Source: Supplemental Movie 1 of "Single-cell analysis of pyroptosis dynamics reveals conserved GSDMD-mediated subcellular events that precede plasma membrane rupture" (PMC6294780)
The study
The authors use live-cell spinning disk confocal microscopy to follow single primary mouse macrophages during pyroptosis, a lytic form of cell death driven by inflammatory caspases and gasdermin D. They compare some features with necroptosis, another lytic form of regulated death.

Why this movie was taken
It is the necroptosis side of that comparison. Bone marrow-derived macrophages from C57BL/6J mice carrying a functional NLRP1b allele (B6 Nlrp1b+) were given TNF (20 ng/ml), BV6 (2 µM) and zVAD-fmk (50 µM), a mix used to induce necroptosis. Single panel: grey is transmitted light (differential interference contrast); green is Sytox Green in the medium, a DNA dye that enters cells whose plasma membrane has lost integrity, shown as a maximum intensity projection of a z-stack (5 or 8 planes, 2 µm apart). One frame every 3 min; the printed clock (h:min) runs from 00:00, the start of imaging, to 03:48. Imaging began at stimulation. Scale bar 10 µm.

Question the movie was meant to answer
How do the cell's shape, surface outline, contact with the substrate and membrane integrity behave over time after this treatment?

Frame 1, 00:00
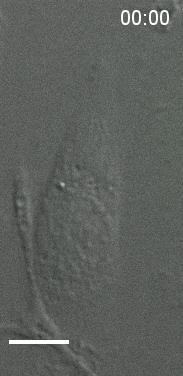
This primary bone marrow-derived macrophage is alive at the start of stimulation, with an intact plasma membrane: no Sytox Green signal marks its nucleus, so the dye is still kept out. The cell is well spread, its thin body and tapering extension giving so little relief in DIC that the margins almost merge with the substrate. Fine granules and one refractile body, probably a vesicle or lipid droplet, lie around a smoother oval area that is probably the nucleus. A slender process, apparently from a neighbouring cell, runs alongside.

Normally, adhesions and cortical actin hold a macrophage flat, while ion pumps balance the osmotic pull of its trapped macromolecules. TNF alone usually favours survival and inflammatory signalling. Here BV6 depletes the cIAPs that ubiquitinate RIPK1, and zVAD-fmk blocks caspase-8, which would otherwise drive apoptosis or cleave RIPK1 and RIPK3. From other work, RIPK1 then engages RIPK3, which phosphorylates MLKL; MLKL oligomerises and permeabilises the plasma membrane.

None of that signalling is labelled here. The movie tests its physical outcome: whether the cell rounds, swells, blebs or loosens its hold on the substrate, and when, relative to those changes, Sytox reaches its DNA.

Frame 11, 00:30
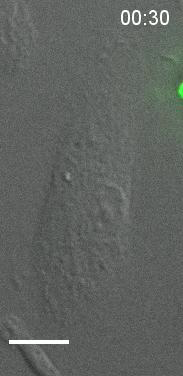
The macrophage is still alive and actively holding its shape half an hour after stimulation: Sytox stays out of its nucleus, and it remains flat, without rounding, swelling or blebs. Its granular cytoplasm reaches somewhat further along the long axis, so if anything the cell has elongated on the substrate. Granules rearrange, and the refractile body moves back and forth without net progress, consistent with working organelle transport and ordinary cytoskeletal remodelling. A curved border near one side now probably outlines the nucleus, smaller and more eccentric than the oval I described earlier.

The neighbour withdrew its slender process within about nine minutes, probably normal motility rather than death.

A Sytox-positive object now reaches the edge of the field. Its faint glow was there by 00:06, too early for the drug mix to be a likely cause, so it is probably a cell or remnant that was already dead. Any RIPK1–RIPK3–MLKL signalling in our macrophage has not yet produced a visible physical effect.

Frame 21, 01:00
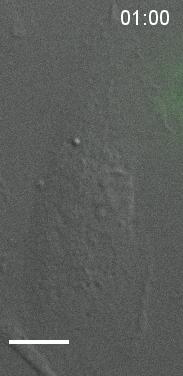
The macrophage is still a living, adherent cell an hour after stimulation, and it is spreading thinner rather than rounding. Its relief in DIC falls by about a quarter to a third between 00:30 and 01:00, until granules and margins barely show, while a neighbour's process stays crisp, so focus alone does not explain the loss. Sytox stays out of the nucleus and no blebs or swelling appear. From 00:45 to 01:00 the nuclear outline and the refractile body both move about 4 to 6 µm toward the tapering end. A shared shift of this kind suggests that the cell body is migrating or spreading, beyond the shuttling of single organelles. A smaller refractile body appears near the margin from about 00:45.

Beside the cell, a thin membrane edge like one seen before 00:30 returns by 00:45 and fades by 01:00, probably a neighbour's ruffle. The Sytox-positive object touches the edge of the field on and off until 00:48, then leaves only a diffuse glow; it may be dead material moved by a live neighbour.

The necrosome may be assembling, but nothing here reports it. If MLKL is already active, its damage is too small, or too well repaired, to stop the cell spreading.

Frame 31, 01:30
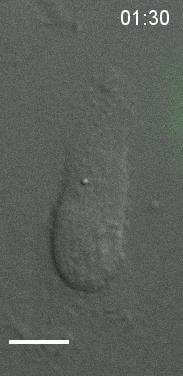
The macrophage is still alive, with Sytox excluded from its nucleus, but it has begun gathering its flat body into a thicker mass. Its margin pulls in and sharpens by 01:09, flattens and spreads again by 01:15, then draws in once more, leaving a smooth, steep, rounded end by 01:30. The probable nucleus moves toward that end, while a thin granular extension remains at the other.

Because the first retraction reversed, actin remodelling and myosin contraction, with local loss of adhesion, explain it better than irreversible collapse. Ruffle- or vacuole-like folds at the rounding end at 01:21 are gone by 01:30, also suggesting an active cortex. Faint granular material beyond this end may be thin lamella still attached, or a neighbour.

This could be ordinary migration or the first rounding before necroptosis. A smaller footprint with a taller body does not require swelling: the same volume may simply be redistributed. No blebs appear, so MLKL damage remains unproven.

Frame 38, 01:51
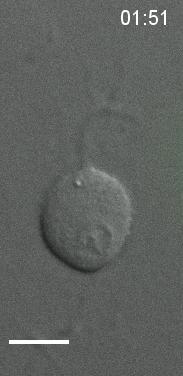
The macrophage is now losing its spread form, in a collapse that looks committed rather than exploratory, yet its plasma membrane still keeps Sytox off the DNA. The rounding at 01:30 first partly reverses: the steep end flattens at 01:39 and loses its smooth outline, although by 01:42 the sides stand up steeply again and the cell never becomes as thin as it was at 01:00. By 01:45 both ends have tapered and pulled in, and by 01:51 the body is a nearly round dome about 17 µm across.

Faint curved outlines left beyond the ends, clearest at one pole, are probably thin lamella or retraction tethers still stuck to the substrate, although a thin membrane balloon is possible. This suggests adhesions fail or the cortex contracts faster than they can release. MLKL-driven ion and water entry may also be inflating the cell: it is wider than before, but without its height, swelling cannot be separated from redistributed volume.

Folded contours around the probable nucleus persist, arguing weakly against mitotic rounding. No large blebs are visible, so shape and adhesion change before Sytox can enter detectably.

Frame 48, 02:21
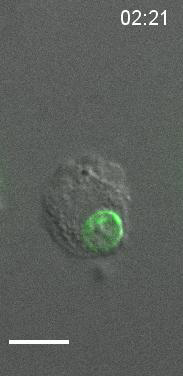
The macrophage has crossed from rounded but sealed to lysed within three minutes: Sytox, still excluded at 02:18, marks its nucleus at 02:21, brightest at the rim, which suits dye binding to peripheral heterochromatin. For the preceding half hour the cell stays a smooth dome 16 to 17 µm wide, with a taut outline and no large blebs. In other work MLKL channels pass sodium, which could draw in water (PMC5752838), but the steady width shows no lateral swelling and height is unknown.

Its remaining ties to the substrate seem to give way just before lysis. The outlines beyond the poles blur while the body stays sharp, as if the body sat in a different plane from them, though focus may contribute. Between 02:09 and 02:15 the arc beyond one pole folds into a blob against the dome, the blob beyond the other pole draws in by about 3 µm, and the dome shifts by about 1 µm. This favours recoiling tethers over a membrane balloon.

Once the barrier fails, the dome gives way to a granular remnant over nearly the same footprint, probably as cytosol escapes and organelles stay behind. Its weaker relief may mean flattening or just more dilute contents. The nucleus stays compact, about 7 µm across. An angular, clearer lobe at one side may be loose membrane. Rounding therefore precedes detectable dye entry by roughly half an hour.

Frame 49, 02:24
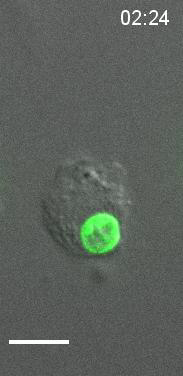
The dead macrophage's DNA is still loading with Sytox, so lysis leaves a lasting leak rather than a brief, resealed breach. Within three minutes the nuclear signal rises from a rim, strongest on one side, to a bright, nearly complete disc. Dye already inside could still be binding, so the rise does not measure pore size.

The remaining dim patches could be DNA-poor regions or simply parts of the nucleus that label late. The nucleus stays about 7 µm across with a sharp border, and no labelled DNA visibly spills into the cytoplasm: the plasma membrane has failed as a barrier, but the chromatin remains confined.

The granular remnant keeps almost the same footprint, while the clearer lobe's edge fades. The nucleus and nearby granular structures shift by only about half a micrometre, and not quite together, probably passive settling as the emptied cell relaxes. Most of the visible change in shape therefore occurred before this interval, while DNA staining continues after it.

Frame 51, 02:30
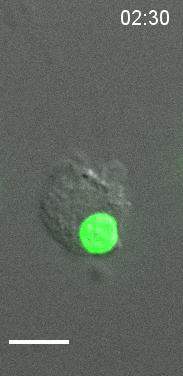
The lysed macrophage goes on taking up dye until its chromatin looks almost evenly labelled: the dim patches shrink by 02:27 and are nearly gone by 02:30. They were therefore at least partly regions that label late, although display saturation and the z-projection could now hide any DNA-poor areas. With the signal near its ceiling, further binding can no longer be followed. The nucleus stays compact, about 7 µm across, with no sign of fragmentation. A very faint Sytox haze also builds up over the remnant; it could be glow from the bright nucleus or dye bound to cytoplasmic nucleic acid, and does not show chromatin escaping.

The granular remnant holds nearly the same footprint, so no second collapse follows. Its clearer lobe, which seemed to be fading, instead becomes a rounder, smooth-edged pocket about 4 µm wide by 02:30. This is probably plasma membrane lifting off the residual cytoskeleton, perhaps as retained macromolecules draw in water, though a small focus change could sharpen its edge. Because it rounds up after dye entry, it is unlikely to mark the initial rupture.

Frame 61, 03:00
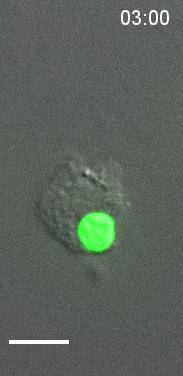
The macrophage is now a mechanically quiet corpse. Without a sealed membrane, it can no longer hold the ion gradients or pressure needed to swell, and ATP loss has probably stopped cortical contraction. The granular remnant keeps nearly the same footprint and internal arrangement. Remnant, nucleus and the out-of-focus spot beyond one pole do move, by about 1.2 µm at 02:51 and then back, but they move as one, so this is probably a stage shift rather than contraction or peeling.

That spot, which approached before lysis, no longer moves closer. This fits a tether that stopped shortening once contraction failed, though its identity remains uncertain. The remnant may be held by such leftovers or may simply have settled; staying put does not show that adhesions survive.

The clear pocket does not keep enlarging. Its outline persists through most of the interval and is irregular and faint by 03:00, so my suggestion of osmotic filling gains no support; slack, leaky membrane fits better.

The nucleus remains uniformly Sytox-positive, compact and unfragmented, so plasma membrane failure has not led to visible chromatin dispersal within about 40 minutes.

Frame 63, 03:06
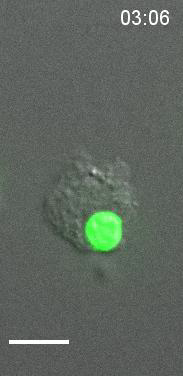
The corpse stays structurally inert, and nothing here suggests renewed movement by the cell. Its nucleus, coarse granules, refractile ridge and the out-of-focus spot beyond the pole all hold still until 03:03, then shift together by about 1.2 µm by 03:06, much as they did at 02:51. A cell that contracts or peels off should distort or change its distance from that spot, so this is probably again a stage shift, though the intact remnant being nudged as one piece cannot be excluded without a fixed landmark.

The nucleus keeps its rounded, slightly flat-sided outline, with bright Sytox still confined to it. Chromatin therefore remains compact about 45 minutes after dye entry. The ridge looks shorter and the surrounding granules somewhat crisper, but a slight focus change could explain this. A faint Sytox glow at the field edge may be other dead material newly brought into view, which also fits a shift of the whole scene.

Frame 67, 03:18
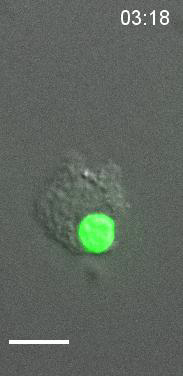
The dead macrophage shows no further active response: its remnant keeps the same shape, footprint and internal arrangement nearly an hour after Sytox first reached the DNA. Nucleus, refractile ridge, granular margin and the out-of-focus spot beyond the pole move together, about 0.6 µm one way by 03:09, partly back, then about 1 µm in the first direction again by 03:18. Such reversing shifts, with no stretch between the parts, strengthen the case for stage movement over contraction or peeling, and the faint Sytox glow at the field edge drops out of view as the scene shifts.

The leaky membrane can no longer support osmotic swelling, while residual cytoskeleton probably holds the organelles and nucleus in their places relative to one another. Whether anything still ties the corpse to the substrate cannot be told from movements that the whole scene shares. The nucleus stays compact and flat-sided, with no labelled DNA visibly escaping. Slow protein loss or DNA degradation could still be under way, but saturated Sytox and DIC would not reveal it.

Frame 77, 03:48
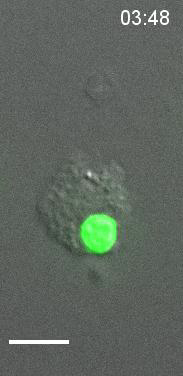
The macrophage remains a leaky corpse that stays in place almost an hour and a half after dye entry: its granular margin, refractile ridge and compact, flat-sided nucleus keep their arrangement, moving together by no more than about 1 µm. Bright Sytox stays confined to the nucleus, whose outline has narrowed by only about 4 to 5% since 02:33. That could be slight compaction or weaker signal at its edge, but it is the opposite of chromatin dispersal.

A thin, round body about 4–5 µm across enters by 03:33, some 28 µm from the nucleus. It travels about 6 µm by 03:36, turns, travels another 11 µm or so by 03:39, then moves less. It looks narrow at 03:36 and rounder afterwards, as if it tumbled. It excludes Sytox or lacks DNA, so it is probably a drifting vesicle or anucleate fragment, though a neighbour's ruffle is possible. It arrives from elsewhere and was not seen leaving this corpse. If it is drifting, the still remnant is either tethered or too heavy to be carried.

Overall, this macrophage retracts and rounds without large visible blebs, draws in its last visible tethers, then loses its membrane barrier and its dome shape, leaving a nucleated remnant. MLKL's role remains inferred from the treatment.

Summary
TNF with BV6 and zVAD-fmk is known to steer signalling towards RIPK1, RIPK3 and MLKL, which permeabilises the plasma membrane; this movie shows only the physical outcome. The macrophage stays sealed and motile for about an hour and is spread thinnest at 01:00. Between about 01:09 and 01:42 it gathers and partly re-spreads more than once, probably through actomyosin contraction and changing adhesion. From 01:45 it commits: both ends retract and the body becomes a smooth dome 16 to 17 µm wide, possibly also inflated by ion and water entry, though its width then stays steady. Between 02:09 and 02:15 the material left beyond both poles draws in, probably the last tethers recoiling as the cell lets go of the substrate. The barrier holds at 02:18 but has failed by 02:21, when Sytox reaches the DNA and the dome gives way to a granular remnant of low relief, probably as cytosol escapes and pressure falls. Sytox labels most of the nucleus by 02:24 and nearly all of it by 02:30. The corpse then stays put until 03:48, its chromatin compact and undispersed, consistent with lost osmotic control.

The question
The movie largely answers it for this one cell. It is spread at 00:00, partly rounded at 01:30 and a dome by 01:51, admits Sytox between 02:18 and 02:21, then remains a granular remnant (02:24 to 03:48). Its surface stays smooth, without large blebs, until lysis; small or brief blebs could be missed in 3-min frames. Contact is inferred: retracting ends and recoiling tethers, with the body sharp while the material beyond it blurs, suggest the cell rounds up and detaches for the most part before it leaks. The stationary corpse could be tethered or merely settled. Height is unmeasured, so swelling cannot be separated from redistributed volume, nor flattening after lysis from loss of contents. With no inhibitor or knockout here, MLKL dependence is not tested. In the study's companion movies a mock-treated macrophage ruffles but stays spread for 3 h, and a pyroptotic one stays spread and extends clear balloons while Sytox enters, so rounding before leakage sets this cell apart. These are single cells.

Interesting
1. Rounding reverses, at least in part, before it commits (01:09 to 01:42). This could be ordinary motility, or sublethal MLKL damage being repaired, which other work links to ESCRT-III (PMC5752838, PMC9622947). I am confident of the reversal, not its cause. Untreated and Mlkl-/- macrophages, with calcium and ESCRT-III reporters, would test it.

2. The outlying tethers draw in at 02:09 to 02:15, minutes before the membrane fails. Final detachment may help trigger rupture, or both may follow from rising damage; confidence in the movement is high, in any link low. Interference reflection imaging with adhesion and membrane markers, at faster frame rates, would test it.

3. Sytox loads the nucleus from a rim, with dim patches filling between 02:24 and 02:30. Some regions may label late, or dye entry may be slow. The sequence is clear, but saturation and projection limit interpretation. Unsaturated, rapid z-stacks with nucleolar and nuclear-envelope markers, plus dextrans of different sizes, would help.

4. A clear pocket rounds up beside the remnant by 02:30, after dye entry, then becomes faint and irregular by 03:00. It may be loose plasma membrane detaching from the cortex; confidence is low because focus could contribute. Membrane and F-actin markers imaged in three dimensions, with osmotic protectants, would test this.

